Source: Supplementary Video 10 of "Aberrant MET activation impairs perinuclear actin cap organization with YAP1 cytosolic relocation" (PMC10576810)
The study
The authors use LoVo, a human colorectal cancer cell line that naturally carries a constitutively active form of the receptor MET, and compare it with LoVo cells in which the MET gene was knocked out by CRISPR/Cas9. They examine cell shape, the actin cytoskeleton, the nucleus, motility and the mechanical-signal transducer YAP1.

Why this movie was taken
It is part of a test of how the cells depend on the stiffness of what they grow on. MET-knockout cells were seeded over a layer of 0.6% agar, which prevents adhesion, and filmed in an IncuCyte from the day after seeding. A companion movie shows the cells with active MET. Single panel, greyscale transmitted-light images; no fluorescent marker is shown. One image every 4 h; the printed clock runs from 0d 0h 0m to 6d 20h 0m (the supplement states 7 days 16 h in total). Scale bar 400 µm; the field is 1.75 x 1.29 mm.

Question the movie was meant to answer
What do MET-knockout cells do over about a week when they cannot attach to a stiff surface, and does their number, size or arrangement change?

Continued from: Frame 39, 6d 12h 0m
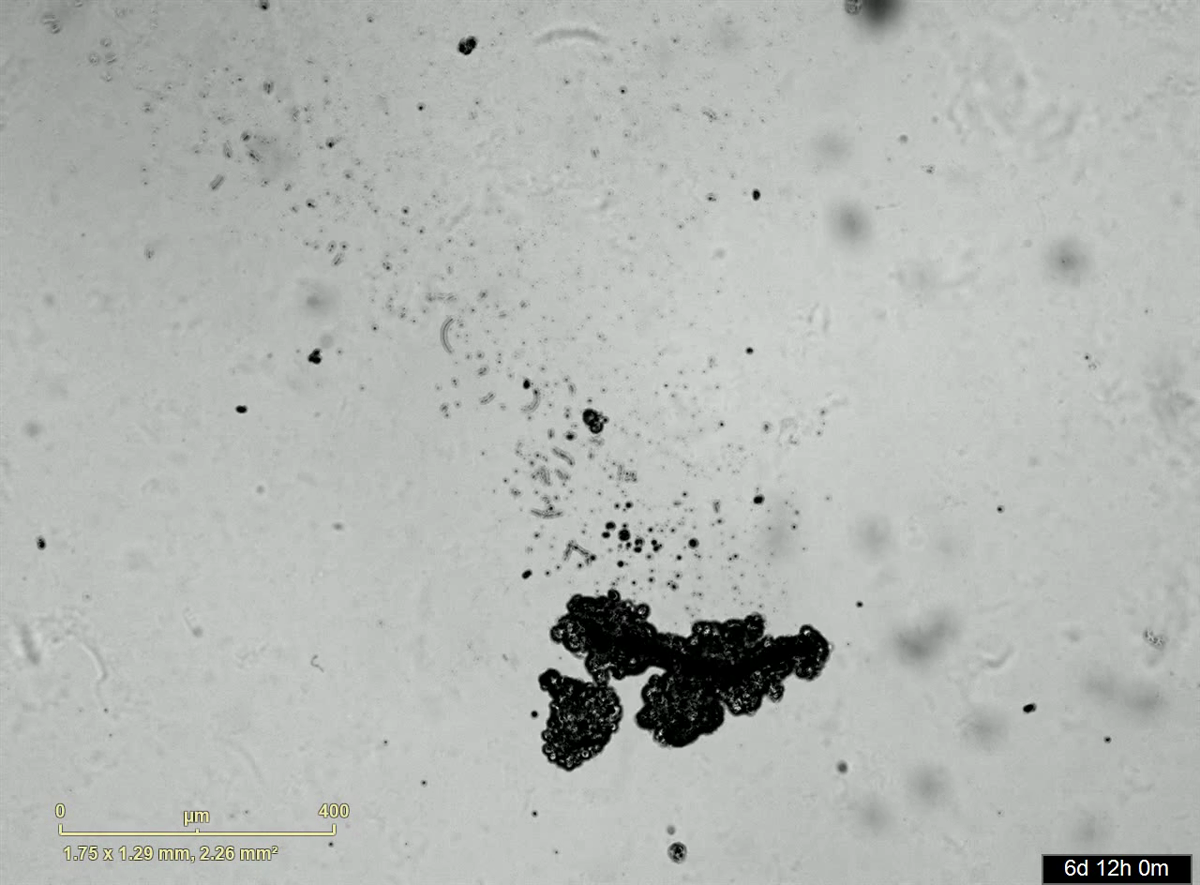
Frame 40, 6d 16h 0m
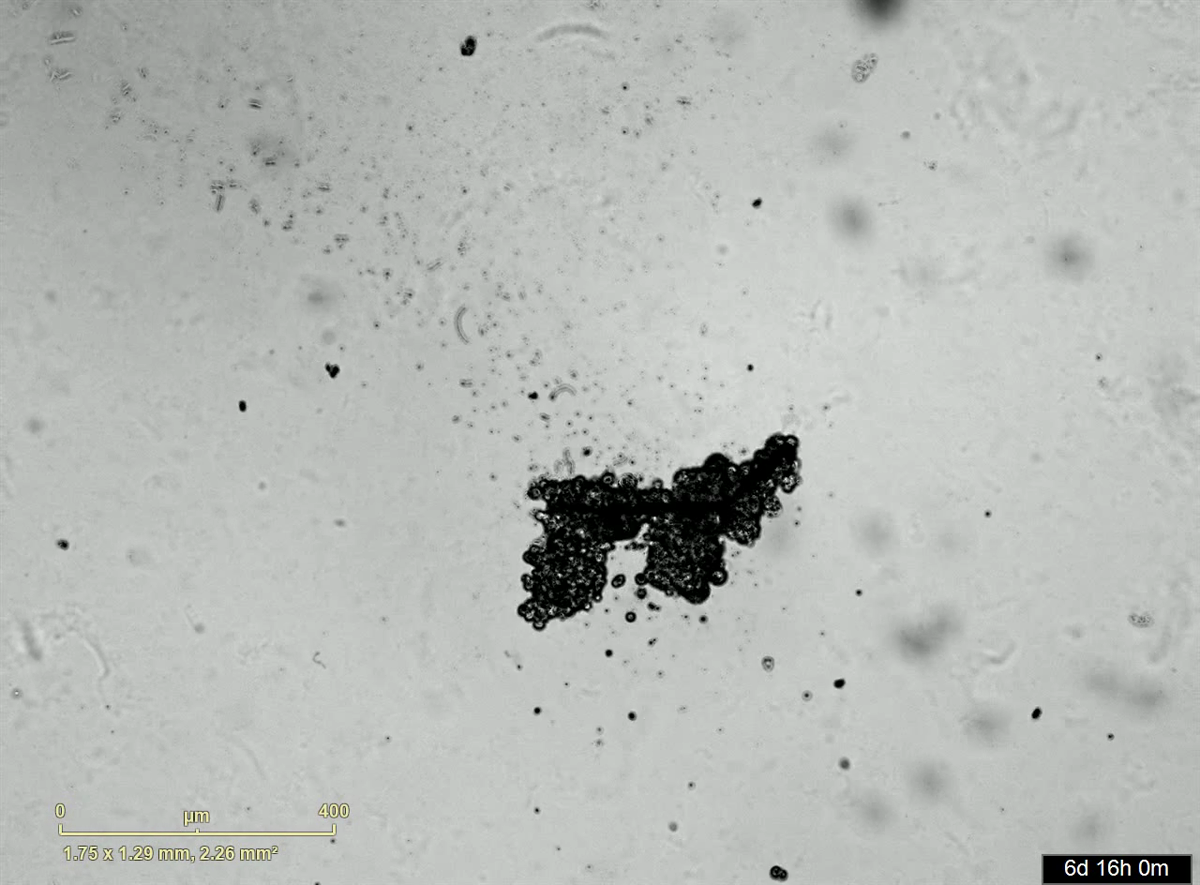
The free MET-knockout clump has rejoined the fibre-bound mass, and the two have travelled about 200 µm together, back toward the debris. The near-contact seen at 6d 12h is now a broad seam, so adhesion probably formed early enough for the clump to be carried along, although 4 h sampling cannot show which came first. The overlap could also exaggerate the seam, and earlier bridges have failed.

The debris stream again shifts only slightly, which supports rolling or sliding over a uniform current. The mass now covers the place where dark bodies lay exposed, and several round bodies lie in the notch and on the far side. Some may be the same remnants, passed over or dragged, and others newly shed cells; their viability is unclear. The small cell group left behind earlier is no longer there and may have been taken up.

The hanging lobe looks squarer, probably from tilting, and round cells still stud the edges. Merger accounts for the larger body without proliferation.

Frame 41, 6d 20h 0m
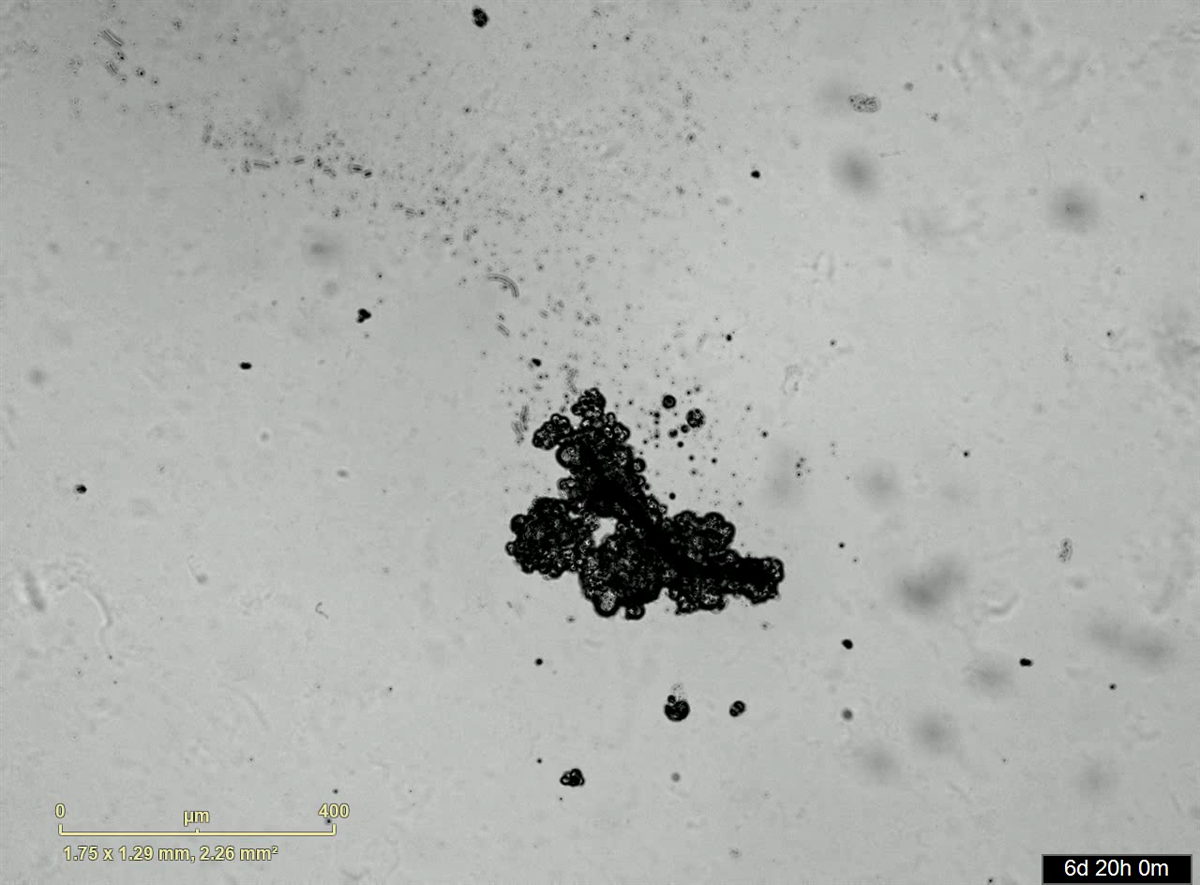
The MET-knockout aggregate stays joined through another rotation, and its lobes come closer together. The fibre turns by roughly 50 degrees, and the clump that rejoined it now meets the neighbouring lobe around a small hole. Rotation probably made this contact and adhesion may retain it; overlap could look similar. Most debris shifts 60-90 µm while the mass largely pivots in place, again arguing against a uniform current carrying everything.

Dark bodies exposed beside the fibre lie roughly where debris beneath the earlier mass would have drifted, so uncovering fits better than a burst of death. Three small groups now lie below; they may have drifted in or been shed.

By the film's end, the cells have gathered into denser lobes but formed no smooth spheroid. Cells and fibre together cover about 0.075 mm², and this figure has stayed between 0.07 and 0.08 mm² since 4d 16h, so net growth is not evident, although stacking could hide some. Some cohesion persists without MET or a stiff substrate, although the fibre supports much of it. Viability remains unproven, and this movie alone cannot assign the weak compaction to MET loss.

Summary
LoVo cells without MET, denied a foothold by agar, persist as round cells held together by cell-cell contacts, probably cadherin-based (LoVo cells express E-cadherin, PMC9775446). At 0d 0h they are singles and clusters of up to about 20. By 12 h they form a raft about 400 µm long, far too fast for division; debris later converging on the same place points to passive gathering down a dished surface or by flow.

The raft breaks up by 1d 20h after a drifting fibre crosses it, and the fibre becomes coated with cells. From 2d to 4d, clumps repeatedly part at narrow bridges and rejoin (regathered by 3d 0h), while contacts within many clumps survive. From about 4d the pieces become fewer, denser and more cohesive: a notch stays filled, and a free clump turns intact. The links between pieces still fail, as at 6d 0h. By 6d 20h most cells sit in one knobbly, fibre-supported body, with modest compaction but no smooth spheroid.

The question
Arrangement is answered clearly: MET-knockout cells stay round and change from scattered clusters (0d 0h) to a loose raft (12 h to 1d 16h), a branched network (3d 0h) and dense lobes (5d 16h, 6d 20h).

Size and number show no net growth. The area covered by cells, clumps and fibre stays near 0.11 mm² from 1d 0h to 2d 16h, falls to about 0.07 mm² by 4d 16h, and stays at 0.07-0.08 mm² to the end. Stacking, cell loss or both could cause the fall. A free clump covers about 0.013 mm² at 4d 8h and again at 6d 0h, and is probably the same one. Division hidden by stacking or balanced by death cannot be excluded.

The companion movie of cells with active MET differs sharply. They form one tight body of 0.035 mm² by 20 h, which darkens and spreads to 0.37 mm² by 6d 20h, about tenfold and far more than the few remaining neighbours could add. It is not seen to split, though it also drifts hundreds of micrometres and picks up a fibre. Its edge stays knobbly too, so early cohesion and growth, rather than a smooth outline, separate the two. This supports a role for MET in anchorage-free growth, but it is one field of each, and starting density and viability are not controlled here.

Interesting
1. Knockout clumps break at bridges but hold inside, and become more cohesive after about 4d, whereas cells with MET are cohesive within a day. Weak actomyosin support of junctions is one guess: in other cell lines, disrupting actin leaves loose clusters whose cells lose contact more readily (PMC6361217). Breakage pattern: fairly sure; mechanism: a guess. Test with E-cadherin and phospho-myosin imaging, blebbistatin and controlled shear, with and without MET.

2. Knockout cells coat the fibre for days without obvious spreading, while a fibre held by the MET-active aggregate keeps a largely bare end to about 4d 0h. Knockout cells may be snagged because they pack loosely, or hold weak integrin contacts. Coating: sure; attachment: unsure. Test with defined fibres with or without collagen, β1 integrin block, and paxillin and YAP1 staining.

3. Dark round bodies stay behind when the aggregate moves at 6d 12h. The MET-active aggregate leaves a similar pile when it drifts away (1d 4h, 3d 16h), so they are not a sign specific to MET loss; collected debris, perhaps including cells dead since seeding, fits both. Non-bonding: moderately sure; death: unsure. Test with live caspase-3/7 and membrane-permeability dyes, plus EdU to measure division alongside death.

